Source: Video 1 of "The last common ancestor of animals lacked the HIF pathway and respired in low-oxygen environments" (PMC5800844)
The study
The authors ask how animals from early-branching lineages deal with low oxygen. They compare genomes for oxygen-sensing genes, and keep single specimens of the marine demosponge Tethya wilhelma at controlled oxygen levels for about 4 days, recording body behaviour and gene expression.

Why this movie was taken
It is an example of the behavioural recordings. One living, unlabelled sponge (yellowish; laboratory-grown clone) sits on black mesh in a 100-mL flow-through glass bottle with black felt behind it, in artificial seawater at 26°C and salinity 32. Oxygen is 21.1 µM, 10% of atmospheric saturation. It is ordinary colour photography from a fixed camera, single view, no fluorescent marker. The methods describe one photo every 30 s and a transparent metric ruler in front of the bottle for scale; the ruled marks along the bottom are probably this ruler, but the tick spacing is not stated. The movie covers 8 h in 466 frames, so roughly 1 min per frame if evenly spaced (inferred). No clock is printed.

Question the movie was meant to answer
How do the sponge's outline and projected area behave over time at this oxygen level?

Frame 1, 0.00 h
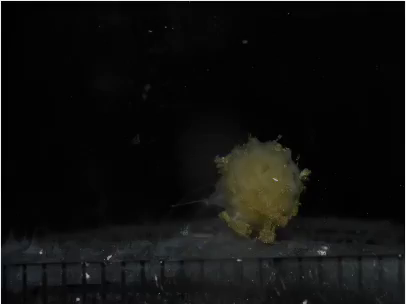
Tethya wilhelma is a ball-shaped demosponge that moves without muscles or neurons. Flagellated choanocytes in its inner chambers draw seawater in through surface pores and push it out through an osculum, bringing food and oxygen to the cells. Radiating bundles of siliceous spicules support the body beneath a firmer cortex riddled with water-filled lacunae. In earlier work on this species, the whole body contracts and re-expands in cycles that run without any outside trigger (PMC1502136). The main effectors are thought to be endopinacocytes, the thin cells lining the canals, which squeeze the canals almost shut and expel their water (PMC4237394). A smaller projected area would therefore report contraction, and the recording asks whether that cycle persists at 10% of air saturation.

The sponge now looks rounded and fairly expanded: a hazy, translucent outer layer surrounds a denser yellow interior, as expected if the peripheral water spaces are open. One frame cannot settle this, because there is no contracted state to compare. On one flank, translucent tissue tapers into a thin thread, probably a body extension of the kind this species uses to attach or creep; in this species such filaments are spicule bundles in a thin tissue sleeve (PMC2749020). An osculum seems less likely. Granular lumps at the surface and base could be tissue knobs, buds or adhering material. Pumping and oxygen uptake are not visible here.

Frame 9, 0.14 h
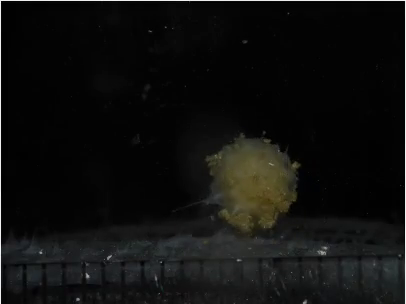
The sponge tips as a nearly rigid body, with no clear contraction. It first rocks slightly back and forth, then in the last minute or two its upper part leans toward the thread-bearing flank while the near face and basal lumps roll upward. The surface lumps keep roughly their spacing, the translucent rim persists and the outline stays about as large, so pinacocytes have probably not squeezed much water from the canals.

The thread's far end barely moves, which fits the idea that it is an anchored extension. Tension along it, or a shift in the basal attachments, could have pulled the body over, but the small rocking beforehand suggests a loosely held sponge nudged by the bottle's flow. The frames cannot separate these. Tilting can also change projected area without any change in volume, so small area changes here should not be read as contraction. Nothing yet points to a response to low oxygen.

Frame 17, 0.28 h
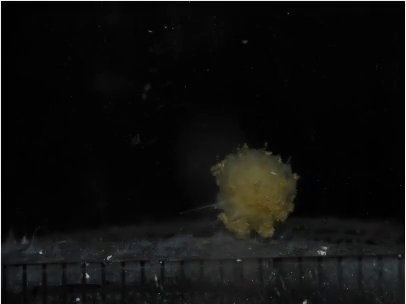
The sponge has probably begun a whole-body contraction. After rocking back away from the thread side, it settles lower, and its outline narrows in both width and height, by roughly 5-7%, most clearly in the last few minutes. Lumps on opposite flanks draw slightly closer, and the translucent cone at the thread's base shrinks. The basal lumps keep their size, which argues against the animal simply moving away from the camera. Tilt could still contribute, so continued shrinkage is needed to confirm this.

If it is contraction, pinacocytes are probably tightening the cortex and canals and expelling water, which would also bring the surface lumps together. The expelled water itself is not visible. Contraction cycles are known in this species at higher oxygen, so this need not be a stress response.

Correction: the thread's far end now travels with the body at about constant length, so my idea that it is firmly anchored is weakened.

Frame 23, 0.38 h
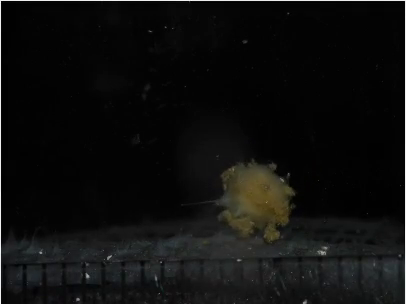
The sponge is contracting as a whole, which now confirms the tentative reading from the last note. Over about 6 min its outline loses roughly 15% in both height and width, so projected area falls by about a quarter. The shrinkage is progressive and too even to come from tilt alone. The basal lumps keep their size and stand out more sharply as the body draws in between them, and the yellow interior looks denser.

Pinacocytes, chiefly those lining the canals, are probably shortening together, narrowing the canals and driving out water while the tissue itself is conserved. Without neurons, such coordination probably depends on chemical signals spreading through the tissue; neither these nor the outflow is visible. Narrowed canals should also restrict flow past the choanocytes.

In the last minute the body rolls about 5° away from the thread side and the thread swings up, perhaps because contraction shifts its basal support. The contractile machinery clearly works at 10% air saturation, but one contraction cannot show an oxygen effect.

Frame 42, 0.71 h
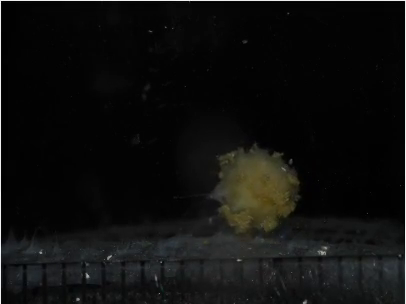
The sponge passes its most contracted state almost at once, near 0.41 h, and is re-expanding, completing most of one contraction cycle. From that minimum it becomes nearly a fifth wider and taller, so projected area grows by about a third. Its flanks round out, the yellow interior looks paler and more diffuse, and the body swells into the gap between the basal lumps. Recovery has taken about 18 min and is still under way, slower than the contraction.

Pinacocytes are probably relaxing, letting the canals reopen. In this species, elastic energy stored in the extracellular matrix is thought to power the first, faster part of refilling, with pressure from choanocyte pumping completing it (PMC4237394); the frames show neither the flow nor which force dominates. Reopened canals should restore water flow past the choanocytes.

The roll away from the thread side finishes around the minimum, at about 12°, and partly unwinds as the body swells: the basal lump farther from the thread lifts while the one nearer to it stays low. The thread ends nearly level, its far end pushed outward with the flank. At 10% air saturation the sponge can therefore both contract and recover, though whether it keeps a normal rhythm needs more cycles.

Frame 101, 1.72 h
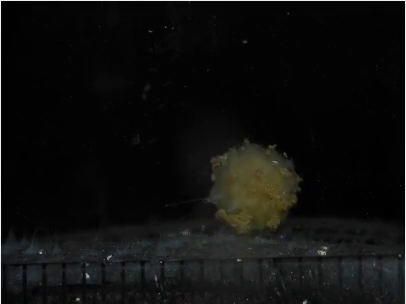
The sponge finishes re-expanding and then holds an expanded state, with no second contraction apparent. It widens and heightens by a further 6-8%, mostly before about 1.05 h. After that its projected area varies by only about 5%, slipping slightly near 1.6 h without any sustained squeeze. The surface lumps spread apart and a translucent rim reappears on the upper flank opposite the thread, as expected if tissue is redistributed around refilled water spaces rather than growing. From its minimum near 0.41 h, refilling therefore takes about 40 min, roughly three times as long as the main contraction.

Pinacocytes have probably relaxed, letting choanocyte pumping and framework recoil fill the canals until cortex tension balances them. Open canals should favour feeding and oxygen supply, but pumping is not visible.

The thread moves outward with the swelling flank and its far end dips as the last of the roll unwinds, consistent with its base being carried by the cortex. At 10% air saturation the sponge can sustain expansion between contractions; one cycle still gives no rhythm.

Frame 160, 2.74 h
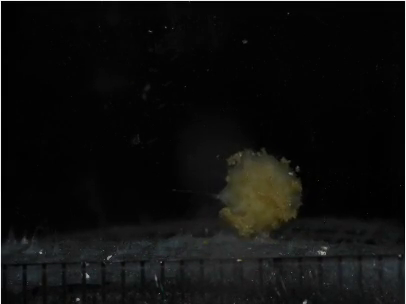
The sponge stays expanded until at least 2.56 h, then probably begins a second whole-body contraction. Before that it settles slightly and rocks, with little net change in width. By 2.74 h it has narrowed by about 10%, with a smaller loss in height, and the flank facing the thread draws inward. Pinacocytes are probably tightening the cortex and canals again, expelling water and reducing flow past the choanocytes.

The body also rolls: its upper lumps shift away from the thread side, the thread swings upward and a basal lump becomes more prominent. A similar roll accompanied the first contraction, so shrinkage may again be unsettling a loosely supported body. Because rolling alters the projected outline, further shrinkage is needed to confirm contraction.

If confirmed, the two onsets lie roughly 2.3-2.5 h apart, suggesting that repeated contractions persist at 10% air saturation. One interval cannot establish regularity or whether low oxygen altered the timing.

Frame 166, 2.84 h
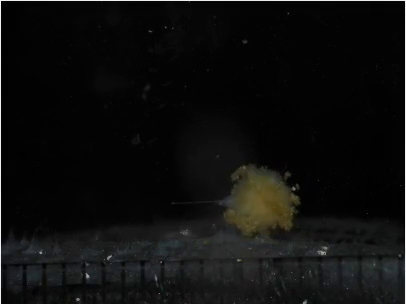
The sponge is now clearly in a second whole-body contraction, confirming the last note's tentative reading. Over about 6 min its outline loses roughly 16% in height and 8% in width, so projected area falls by about a quarter. The top descends while the base stays nearly in place, and most of the drop comes after about 2.77 h. The surface lumps keep their size but project further as the cortex between them withdraws, and the interior looks denser, as expected if water leaves the canals while tissue is conserved.

Pinacocytes are probably shortening together across the body, repeating the first contraction at similar speed. Height falls more than width, perhaps because the body also rolls: the thread tilts up, then swings down to level without obvious shortening, so it seems carried passively by the cortex.

At 10% air saturation, the contractile system has recovered enough to fire again about 2.3-2.5 h later. Whether this interval is normal needs more cycles and a higher-oxygen comparison.

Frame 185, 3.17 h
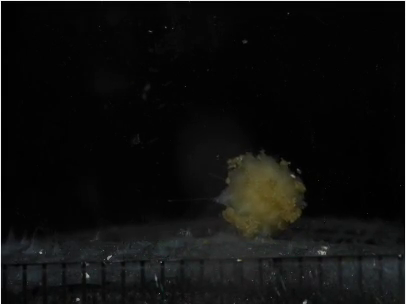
The sponge finishes its second contraction and re-expands, completing another squeeze-and-refill sequence. It shrinks slightly more until about 2.91-2.94 h, then swells steadily. By 3.17 h it is roughly 15% wider and 20-25% taller than at its minimum. The upper lumps separate, the interior looks paler and the translucent cone at the thread's base enlarges, as expected if water reopens the spaces within conserved tissue.

Pinacocytes are probably relaxing while choanocyte pumping, framework recoil or both refill the canals; neither is measurable here. The width recovers at about the same pace as after the first contraction, so this second cycle shows no obvious slowing at 10% air saturation. The two minima lie about 2.5 h apart, close to the interval between onsets, but two cycles still cannot establish a rhythm.

The thread dips and levels as the body swells and its roll begins to unwind, supporting passive carriage. A second, very faint strand above it could be another body extension or a spicule.

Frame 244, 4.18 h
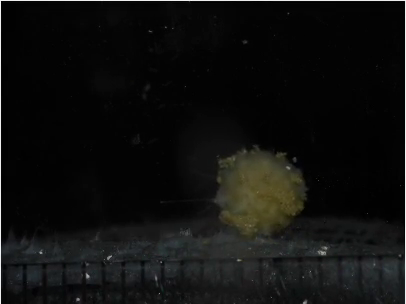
The sponge completes its second refill and then holds an expanded state, with no third contraction yet. It widens by roughly 8-10% and heightens by about 5%, nearly all before about 3.5 h, and afterwards its outline varies only slightly. From the minimum near 2.9 h, refilling takes about 35 min, close to the first cycle, so recovery shows no obvious slowing after several hours at 10% air saturation.

Pinacocytes have probably relaxed and stayed relaxed, keeping the canals open for choanocyte-driven flow, although flow itself is not visible. The flanks round out, the upper lumps spread toward the thread side, and the thread's far end moves outward, as expected if the swelling cortex carries them, perhaps with a small roll.

Correction: the translucent cone is now partly absorbed into the rounded flank despite full expansion, so its size is not a reliable gauge of contraction. If the roughly 2.4 h interval repeats, the next contraction should begin near 5 h.

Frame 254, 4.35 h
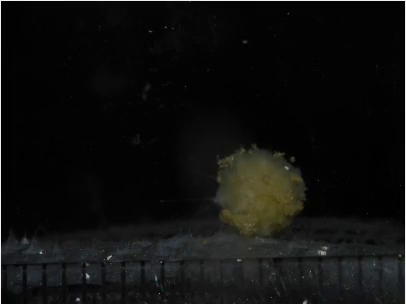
The sponge stays expanded through this interval, and no third contraction begins. Its width and height change by no more than a percent or two, the rounded flanks hold, and the translucent rim on the upper flank opposite the thread persists, so its canals have probably stayed open with the pinacocytes relaxed. By 4.35 h the expanded plateau has lasted about 50 min, still well short of the roughly 1.5 h seen before the second contraction, so this quiet fits the earlier timing.

The upper lumps drift slightly toward the thread side while the basal lumps stay almost in place, which suggests a very small roll rather than squeezing. The thread becomes fainter and its far end rises a little without clearly shortening. It has probably swung slightly out of the focused or well-lit plane, so its fading is not good evidence of retraction. Nothing here points to a separate response to low oxygen.

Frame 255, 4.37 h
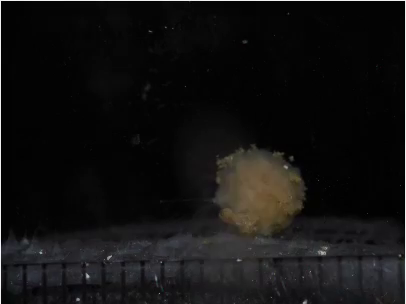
The sponge stays expanded and does nothing new in this minute. Its width and height are unchanged within measurement error, the surface and basal lumps keep their places to within a slight rock, and the thread holds its length and angle. The pinacocytes have therefore probably stayed relaxed and the canals open, continuing the plateau, with no sign yet of the third contraction expected near 5 h.

The body's abrupt change in hue is probably a camera colour-balance or exposure shift, or a brief change in lighting, because the mesh and ruler brighten and change tint in the same frame. A change in pigment, symbionts or tissue oxygenation would not be expected to alter the surroundings, and a whole-body pigment change within a minute is unlikely. The sponge's tint should therefore not be read as a low-oxygen response. Interior colour and density are also weak evidence of contraction across this point; the outline and the spacing of the lumps remain the better guides.

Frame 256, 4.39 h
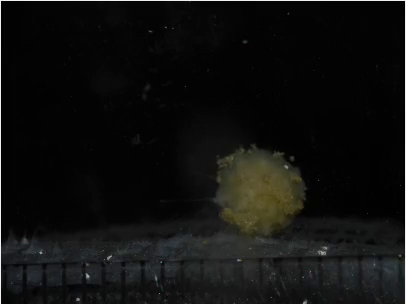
The sponge stays expanded, and its contractile state does not visibly change in this minute. Its outline matches the previous one to within measurement error, the surface and basal lumps keep their spacing, and the thread holds its length and angle. The pinacocytes have therefore probably remained relaxed and the canals open, with the plateau now lasting a little under an hour and no third contraction under way.

The body's tint and brightness return to their earlier levels within a single frame, and the mesh and ruler shift back with it. This reversal strengthens the case for a camera or lighting cause, though it cannot tell the two apart: a real change in pigment or symbionts should not come and go within about a minute, nor carry the surroundings along. The whole episode therefore says nothing about the sponge's response to 10% air saturation.

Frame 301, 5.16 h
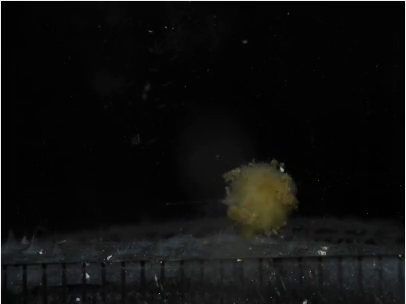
The sponge holds its expanded state until about 5.02 h, then contracts for a third time. By 5.16 h its outline has lost about 17% in width and 15% in height, so projected area falls by roughly 30% within about 8 min. Both flanks draw in by similar amounts and the top descends over a nearly stationary base, so this contraction needs little help from rolling to explain it. The interior looks denser while the surroundings keep their tint, consistent with pinacocytes tightening the cortex and canals and driving water out of conserved tissue.

The onset fits the prediction of near 5 h. With three onsets roughly 2.3-2.5 h apart and two plateaus each lasting about 1.5 h, a regular rhythm at 10% air saturation becomes much more plausible. The timing probably comes from the sponge's own coordination system, though an unseen external cue is not excluded.

The thread keeps its length and moves inward with the shrinking flank, again supporting passive carriage. Whether this is the minimum is not yet clear.

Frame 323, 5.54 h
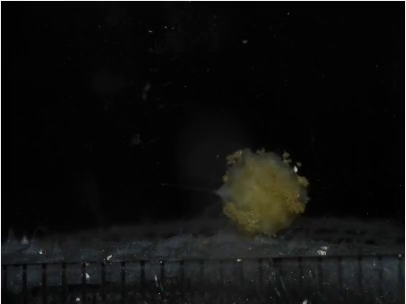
The sponge completes its third contraction and refills most of its lost volume. It still sheds about another sixth of its projected area by 5.21-5.23 h, when the interior looks densest. By 5.54 h it is roughly 30% wider and taller than at that minimum, close to its previous expanded size. Gains are fastest until about 5.42 h and then taper, as expected if pinacocytes relax and inflow driven by framework recoil or choanocyte pumping meets rising cortex tension. The surface lumps spread apart while keeping their size, which supports refilling of water spaces rather than tissue growth.

The three minima now lie about 2.5 and 2.3 h apart, so both contraction and recovery persist without obvious slowing at 10% air saturation. Whether this rhythm is normal still needs a higher-oxygen comparison.

Just before the minimum, between about 5.18 and 5.20 h, the body lurches: it drops and rolls roughly 10° away from the thread side, as in the first two contractions, probably because the shrunken body shifts on its basal support. This time it keeps the roll while refilling instead of turning back. The thread almost disappears from view during the lurch, dips, then ends with its far end above its base, as the retained roll would predict; its length stays similar.

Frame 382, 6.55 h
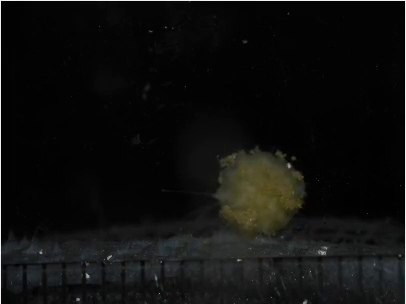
The sponge tops off its third refill and then holds an expanded state, with no fourth contraction yet. Its outline gains only a few percent, nearly all by about 5.7-5.9 h, and then stays steady. Refilling from the 5.23 h minimum therefore takes about half an hour, as in the earlier cycles. The pinacocytes have probably stayed relaxed, leaving the canals open for choanocyte-driven flow. If the interval of roughly 2.3-2.4 h repeats, the next contraction should begin around 7.4 h.

During this plateau the body shifts slowly toward the thread side, by about 5% of its width and mostly before 6.2 h. The upper lumps move further than the basal ones and the thread's far end dips, so the sponge seems to roll slightly as a unit. Faint strands run from the lower thread-side flank toward the mesh. They may be attachment extensions that pull on the body, but flow or settling could also move it, and no strand is seen shortening.

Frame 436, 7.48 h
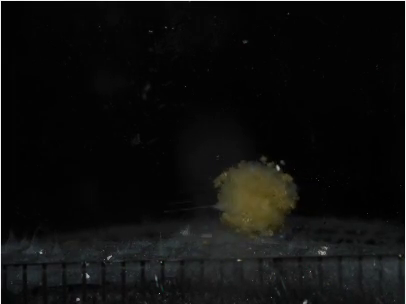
The sponge holds its expanded plateau through about 7.33 h, then enters a fourth whole-body contraction. By 7.48 h its outline has lost roughly 10% in both width and height, so projected area is down by about a fifth, with most of this arising within the last 9 min. The interior becomes denser and more uniform and the surface lumps stand out from the receding cortex, as expected if pinacocytes tighten together and expel canal water from conserved tissue.

The onset fits the predicted 7.4 h. Four onsets now lie roughly 2.3-2.5 h apart, strengthening the case for a regular internal rhythm at 10% air saturation, though the comparison with higher oxygen is still missing.

The upper lumps and thread base swing toward the thread side and downward, a roll of about 7°, while the base stays put. This is opposite to the main roll in each of the first three contractions, so contraction probably unsettles a loosely supported body without setting a fixed direction from the start. The thread dips with it, apparently carried passively.

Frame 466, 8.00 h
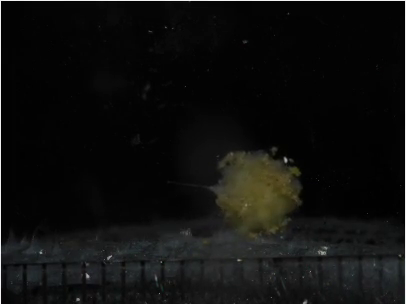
The sponge completes its fourth contraction and refills most of the lost water as the recording ends. It shrinks further to a minimum near 7.6 h, then becomes about 30% wider and a quarter taller by 8.00 h. The surface lumps spread apart and the dense interior becomes more diffuse, as expected if pinacocytes relax and framework recoil, choanocyte pumping or both reopen the canals. Its projected area has regained more than 90% of the plateau value and may still be rising, consistent with the half hour or more needed in earlier cycles.

Between about 7.55 and 7.62 h, around the minimum, the body rolls back by roughly 20° away from the thread side, carrying the thread base upward; the direction matches the roll near the end of the earlier contractions. It keeps most of this new tilt while refilling, so the roll is separate from the volume change and probably reflects loose basal support.

Four minima now lie about 2.3-2.5 h apart. Over these 8 h, the sponge therefore keeps a regular rhythm of brief contraction, slower refill and long expansion at 10% air saturation. Whether low oxygen alters its period or amplitude requires comparison with the same animal at higher oxygen.

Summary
*Tethya wilhelma* pumps seawater through a canal system with flagellated choanocytes. Without muscles or neurons, its pinacocytes, chiefly those lining the canals (PMC4237394), are thought to tighten and expel water from conserved tissue. Over 8 h at 10% air saturation, this sponge completed four whole-body contractions, beginning near 0.2, 2.65, 5.0 and 7.4 h and reaching minima near 0.41, 2.92, 5.21 and 7.6 h. Each took roughly 11-17 min from onset to minimum. The first three refills took about 40, 30 and 30 min and were followed by expanded plateaus of roughly 1.5 h. The fourth refill was nearly complete when recording ended.

As the body shrank, its surface lumps crowded together while keeping their size; during refilling they spread apart again. This supports water loss and return rather than tissue loss and growth. Relaxed pinacocytes, framework recoil and choanocyte pumping probably drive refilling, but flow and cell shape were not visible. The loosely held body also rolled around each contraction, altering its outline independently of volume.

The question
At 21.1 µM oxygen, the sponge's outline and projected area cycle regularly: they fall together, recover more slowly, then stay nearly steady, with minima 2.3-2.5 h apart. The visible area drops by 37-42% from plateau to minimum, with width and height each down by roughly a fifth to a quarter; if all dimensions shrink alike, about half the body volume is expelled. The expanded state at 4.18 h against the contracted state at 5.16 h, just before the minimum, shows this best; 0.71 h and 8.00 h catch refilling. The movie answers the descriptive question clearly for this animal over 8 h, with no slowing of contraction or refilling across the four cycles. It cannot show whether low oxygen changes period or amplitude, because it has no higher-oxygen comparison. Other specimens in an earlier laboratory study had mean undisturbed cycles of about 76-115 min (PMC1502136), so this cycle is long, but animals and conditions differ too much to blame oxygen.

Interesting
1. Contraction is two to three times faster than refilling: the middle 80% of the area change takes 8-9 min down and 20-27 min back up, fast at first and then tapering. In this species, stored elastic energy is proposed to start refilling and pumping pressure to finish it (PMC4237394), and the taper fits that. The asymmetry is fairly certain; its cause is a guess. Tracking particles at the osculum, or slowing choanocyte flagella, would test whether pumping sets the refill rate.

2. The body rolls about 10-20° away from the thread side during every contraction, at or shortly before the minimum. The roll largely turns back during the first two refills but persists through the third, and the fourth contraction begins with a roll the opposite way. Shrinkage may lift or redistribute basal attachments so that the body tips toward one side, perhaps aiding creeping. The rolls are clear; this role is speculative, and bottle flow could contribute. Two-angle imaging with flow on and off, plus close views of the attachments, would separate these.

3. The flank thread persists for 8 h and moves with the cortex without clear shortening, even while the body contracts; its angle follows the body's roll. Body extensions in this species are spicule bundles in a thin tissue sleeve (PMC2749020), so it may be a stiff filament lacking the contractile behaviour of the body. I am moderately sure it is passive, since projection and focus limit length measurements and it almost vanishes at times. Close-up 3D imaging and actin and spicule staining would test this.

